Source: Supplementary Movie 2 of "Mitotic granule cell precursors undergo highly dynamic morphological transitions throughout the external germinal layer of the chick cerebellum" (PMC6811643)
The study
The authors label granule cell precursors in the external germinal layer (EGL), a transient layer of the developing cerebellum, and examine their shape, behaviour and differentiation in fixed tissue and in live slices.

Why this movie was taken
It is part of the live imaging of individual precursors in otherwise normal tissue. The rhombic lip was electroporated in ovo at about embryonic day 4 with Tol2:GFP, which integrates into the genome and labels a sparse subset of cells. At E14 the cerebellum was cut into 250 µm sagittal slices, embedded in collagen and filmed on a confocal microscope (20x objective), one time point every 20 min. Single panel; the frames appear as inverted greyscale, so GFP-labelled cells look dark on a pale background. Each image is probably a projection of selected z-planes. A blue arrow marks a cell of interest in the first frame. The printed clock runs from 0 to 760 min. A scale bar is drawn, but its length is not stated for this movie.

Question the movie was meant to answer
How do the shape, processes and position of labelled granule cell precursors change over time?

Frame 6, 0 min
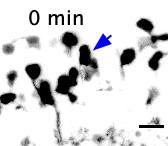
The cells on view are granule cell precursors, born at the rhombic lip and now housed in the external germinal layer, a temporary proliferative sheet under the pia. In work on chick and mouse, Purkinje cell-derived Sonic hedgehog keeps these precursors dividing. They then exit the cycle, extend parallel fibres deeper in the layer, and migrate inward along Bergmann glia to form the internal granule layer. At E14 the chick layer should be actively expanding. Because Tol2:GFP marks only scattered lineage members, single outlines can be followed among unlabelled neighbours, to ask whether precursors are static dividing cells or ones that change shape, grow processes and move.

At the start the precursors are already varied. Some are rounded, several taper into a short process, and one elongated cell deeper in the group is associated with a long process running away from the others, presumably inward if the pia lies toward the top. The arrowed cell is a compact column elongated along that same axis, with no clear long process, touching a fainter labelled neighbour. Its shape alone cannot say whether it is cycling, migrating or differentiating. Parallel fibres normally run mediolaterally, so this sagittal slice would show them mostly end-on and could hide them.

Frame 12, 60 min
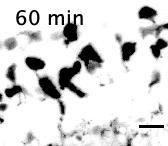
The precursors are remodelling their outlines within an hour while their bodies largely keep their relative places, so this looks like active protrusion rather than migration; the shared shift toward the presumed pial side is probably slice drift. The arrowed cell changes from a column to a broad wedge within 20 minutes, then shows short downward prongs, although its overlap with the labelled neighbour leaves the ownership of some of that outline uncertain.

In the central cluster, a short stub lengthens steadily into a thick arm pointing obliquely inward, probably driven by actin at its tip and supported by microtubules. Nearby, a teardrop-shaped cell flattens sideways but keeps its thin process, and a cell deeper in the group displays fine branches. The long inward process now carries a swelling close beneath its cell body, which could be moving cytoplasm or local remodelling; the cell body has not followed it inward. No division is clear.

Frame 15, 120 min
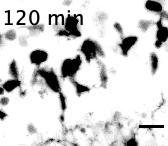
The precursors are now redistributing cytoplasm along their processes and trading one protrusion for another, mostly without translocation of cell bodies beyond the shared drift. The exception is a fainter, spindle-shaped cell far to the side, which glides outward by about a quarter of the scale bar relative to its surroundings between 80 and 120 min.

In the central cell, the thick arm becomes a thin, faint neck ending in a broad, pointed foot within 20 minutes. The neck still links foot to body at 120 min, so this is probably a growth-cone-like expansion rather than a division; a second labelled cell contacting the arm is less likely but possible.

The elongated cell pushes its thickened process slightly further inward, with a bead beyond it, while its outer end becomes ragged. Its body has not followed.

Protrusion is reversible: a precursor to one side of the group loses its thin inward tail, and the arrowed cell's wedge becomes compact with one blunt inward point. A faint inward process thickens beside it, perhaps belonging to its dim neighbour. The teardrop cell rounds up briefly, then broadens again without dividing, so rounding alone does not signal mitosis here.

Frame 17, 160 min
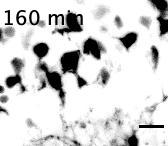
The precursors keep restructuring, and the elongated cell now gives the first hint of its body moving inward. Its sloping outer end narrows to a short trailing process while the body gathers into an oval below it. Neighbouring cells drift outward, so the gap from the teardrop cell above widens. Its leading process does not advance: the thick part shortens and the distal bead disappears. Probably the nucleus and surrounding cytoplasm are moving into the dilated process, as in nucleokinesis, although simple cytoplasmic redistribution could look similar.

The arrowed cell forks again, growing a second inward prong that is the longer by 160 min. A fine strand toward the faint inward element appears at 140 min but is no longer clear at 160 min, so their connection remains unresolved.

The central cell turns squarish and sprouts another short inward leg, while its neck still holds the foot, favouring a persistent process over division. The teardrop cell rounds up but keeps its process; no division is seen.

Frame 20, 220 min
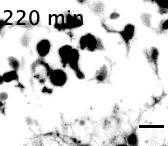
The precursors now show opposite fates for their processes: some withdraw them and round up while others grow new ones. The elongated cell loses its inward process by 180 min, then becomes nearly spherical by 200-220 min, still holding its outer process. Its body moves no further inward relative to its neighbours, so my nucleokinesis reading at 160 min now looks weak. Mitotic rounding with one process retained is possible, but only a split into daughters would establish it.

A cell to one side of the group does the reverse: its short lateral point becomes a long, curved process, and a thin inward process emerges as its body narrows, probably through new actin- and microtubule-based outgrowth. Farther out on that side, another cell also displays a long, thin inward process.

The central cell's neck refills into a thick arm continuous with the foot, supporting a single cell shifting cytoplasm. The arrowed cell withdraws its longer prong between 180 and 200 min and becomes compact, leaving a shallow inward notch.

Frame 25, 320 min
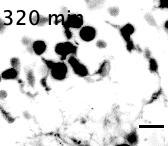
Precursor bodies are now clearly changing position. The cell farthest to the side slides inward along its leading process by nearly half the scale bar, mostly between 220 and 260 min, then stalls, against the group's slight outward drift. This move-then-pause pattern fits nucleokinesis, probably microtubule- and myosin-driven.

In the central cluster, the arm thickens until, by 320 min, a rod-shaped body has separated from a squat one that keeps a short inward leg. My single-cell reading now looks wrong: probably two overlapping precursors, one moving inward out of the pair. Division is possible, but no spherical stage preceded the split.

The arrowed cell rounds into a sphere by 240 min, separates from its dim neighbour, and stays round without dividing. The former elongated cell also remains a sphere. The strip at its outer side branches toward the teardrop cell and toward a deeper bead, and a thin pale seam divides it from the sphere at 280 min, so it may be another cell's process touching it. Both precursors have then probably withdrawn their processes to enter mitosis together, although neither has split. The cell with the curved lateral process thins and shortens it while its inward one thickens into a swollen trunk, suggesting a switch in polarity.

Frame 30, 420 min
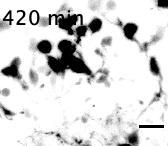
The arrowed precursor divides, the first convincing mitosis in the movie. It stays spherical through 340 min, stretches into an oval roughly parallel to the presumed pial surface at 360 min, and is two smaller bodies with a pale gap between them by 380 min. This means its rounding since about 240 min was probably mitotic entry, and that the earlier forked prongs belonged to a cell still able to divide. Anaphase and actomyosin-driven cleavage fit within roughly 40 min. Both daughters stay at similar depth and soon lose their roundness; by 400-420 min the inner one adjoins a ragged inward process, though fine strands were already there, so new growth is uncertain.

The other rounded precursor, spherical for about as long, probably divides at nearly the same time. It loses its round outline by 340 min, turns ragged inwardly, and at 380 min a cleft separates a tapered body from a second lobe against the rod-shaped cell. Overlap hides the cleavage itself, and the tapered body takes in the strip that lay beside the sphere, so the daughters cannot be assigned with confidence. The squat cell's leg thickens onto the rod, reopening whether they are separate cells.

The cell with the swollen trunk draws that cytoplasm back into its body, leaving a thin, branching inward process, so no inward translocation followed.

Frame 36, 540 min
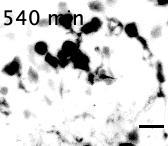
The precursors keep reshaping at both ends, and one resumes migration. The farthest side cell slides inward by roughly a third of the scale bar, gradually across the interval. Its body stretches and pinches at the waist while the process ahead condenses into a branching foot, so it has moved inward in two steps with a long pause between, as in saltatory nucleokinesis. Finer timing is limited because the 460 min image repeats the 440 min one.

The swollen-trunk cell refills its inward process from 480 min and a lacy outgrowth opens on its opposite side, yet its body stays put: cytoplasmic surges need not commit a cell to move.

In the cluster, the rod-shaped cell now looks bipolar. Its inward tip leads to a swelling foot, and by 500-520 min a strand clearly runs from its outer end. The ragged process I linked to the inner daughter is therefore probably, at least in part, this cell's trailing process.

The arrowed cell's two daughters press back together into one two-lobed mass. A gap lay between them at 380 min, so they probably overlap or adhere; failed cytokinesis is possible but less likely.

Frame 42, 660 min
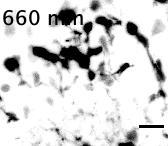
The arrowed precursor's two daughters come apart again, which supports a completed division. Their shared mass lengthens until 580 min, is deeply constricted by 600 min and shows a clear gap by 620 min. Each then grows inward: the one nearer the side cells forms a ragged branch from 600 min that thickens, the other a stout process by 660 min. They have probably left mitosis and rebuilt a protrusive cytoskeleton, though some strands overlap with neighbours.

The teardrop cell, still round and only touching the tapered body at 640 min, runs into one smooth column with it by 660 min. Either its cytoplasm is pouring into a dilated process of its own, or two cells now overlap; the first would mean the tapered body was never a daughter.

In the cluster, a blunt sideways process emerges around 600 min and thickens into a club. Beyond it, a thin process advances outward and sideways, then mostly stalls as its tip swells into a spindle; this is probably cytoplasm filling a growth-cone-like ending, although a small migrating body is possible.

The swollen-trunk cell extends its process to the far side cell, perhaps following that cell's path, but its own body stays put. The far cell has paused again.

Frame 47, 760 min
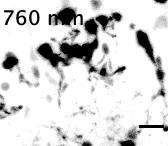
The swollen-trunk precursor finally commits and moves inward. Between 660 and 700 min its cell body empties into the dilated trunk, and by 720 min it is a teardrop tapering into the process that reaches the far side cell. A bead left behind then fades, probably a remnant of its trailing end. This fits nucleokinesis: the earlier surges stalled, and this one probably carried the nucleus. The far cell barely advances, though its branched foot extends thin inward twigs.

The column on the cluster's opposite flank behaves similarly. Its outer end draws toward the cluster by about 0.4 of the scale bar while a fine process lengthens straight inward from beneath it, mostly by 760 min. One cell body is probably shifting into its own process, though two overlapping cells could look alike.

The daughter nearer the side cells gains a second rounded lobe by 760 min, joined by a thin bridge. A swollen process is likelier than another division, given the short interval and lack of prior rounding. The cluster's club swings outward and meets the other daughter by 720 min; that daughter enlarges as the link thins, so cell ownership is unclear. The spindle shrinks while a bead swells nearer the cluster, favouring shifting cytoplasm over a small migrating body.

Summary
Granule cell precursors here behave as motile, shape-changing cells, some of which remain able to divide. Other work shows that Purkinje-derived Sonic hedgehog sustains their proliferation before differentiation and inward migration (PMC7843939). In the first 160 min, precursors extended, swelled and withdrew processes within one or a few 20-min intervals, and most bodies moved little beyond the shared drift. The exception was the farthest side cell, which glided outward, reversed at about 200 min, slid inward until 260 min, paused, and advanced again up to 540 min. Its neighbour repeatedly filled and emptied an inward process before its body followed at 660-720 min, probably by nucleokinesis. The arrowed cell grew and withdrew prongs, rounded from about 240 min, and divided at 360-380 min. Its daughters pressed together around 540 min, separated by 620 min, and grew new processes by 660 min. The elongated cell lost its long inward process by 180 min, stayed spherical from about 220 to 320 min, and probably divided by 380 min, although overlap hid its cleavage and the fate of its daughters.

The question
The movie answers partly. It shows clearly that shape and processes change within tens of minutes and reversibly: compare the arrowed cell at 0, 120 and 320 min, and the elongated cell's inward process, present at 120 but gone by 320 min. Position changes are selective, intermittent and can reverse: the two side cells at 320, 540 and 760 min show the best inward movement, while many bodies mostly stay put. The 340-380 min frames support division after protrusive activity, with rounding first: firmly in the arrowed cell, probably in the elongated one. The movie cannot establish differentiation, what fibres the cells follow, or population frequencies. Drift, projection overlap, presumed pial orientation and mediolateral processes hidden in a sagittal slice limit the rest.

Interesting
1. The arrowed cell stayed round for about two hours before dividing, whereas dividing precursors in two sister movies of this study were round for roughly 60-80 min. This could be early rounding in G2, normal variation, or a mitosis slowed by slice culture or light. I am fairly sure of the timing, unsure of the cause. Labelled histone H2B would time chromosome condensation, and lower light doses would test for stress.

2. A process can fill with cytoplasm without the cell moving, as the side cell's did before 660 min. Moving the nucleus may be the separate, limiting step. Confidence is moderate, because no nucleus is labelled. Imaging nucleus and centrosome together, with myosin II or dynein inhibited, would test this.

3. The same side cell extended its process to the cell ahead and moved along a similar line. They could share a Bergmann glial fibre, or the follower could be guided by the leader. Confidence is low: it is one pair and contact may be projection overlap. Labelling glia in a second colour and ablating the leader would separate these.

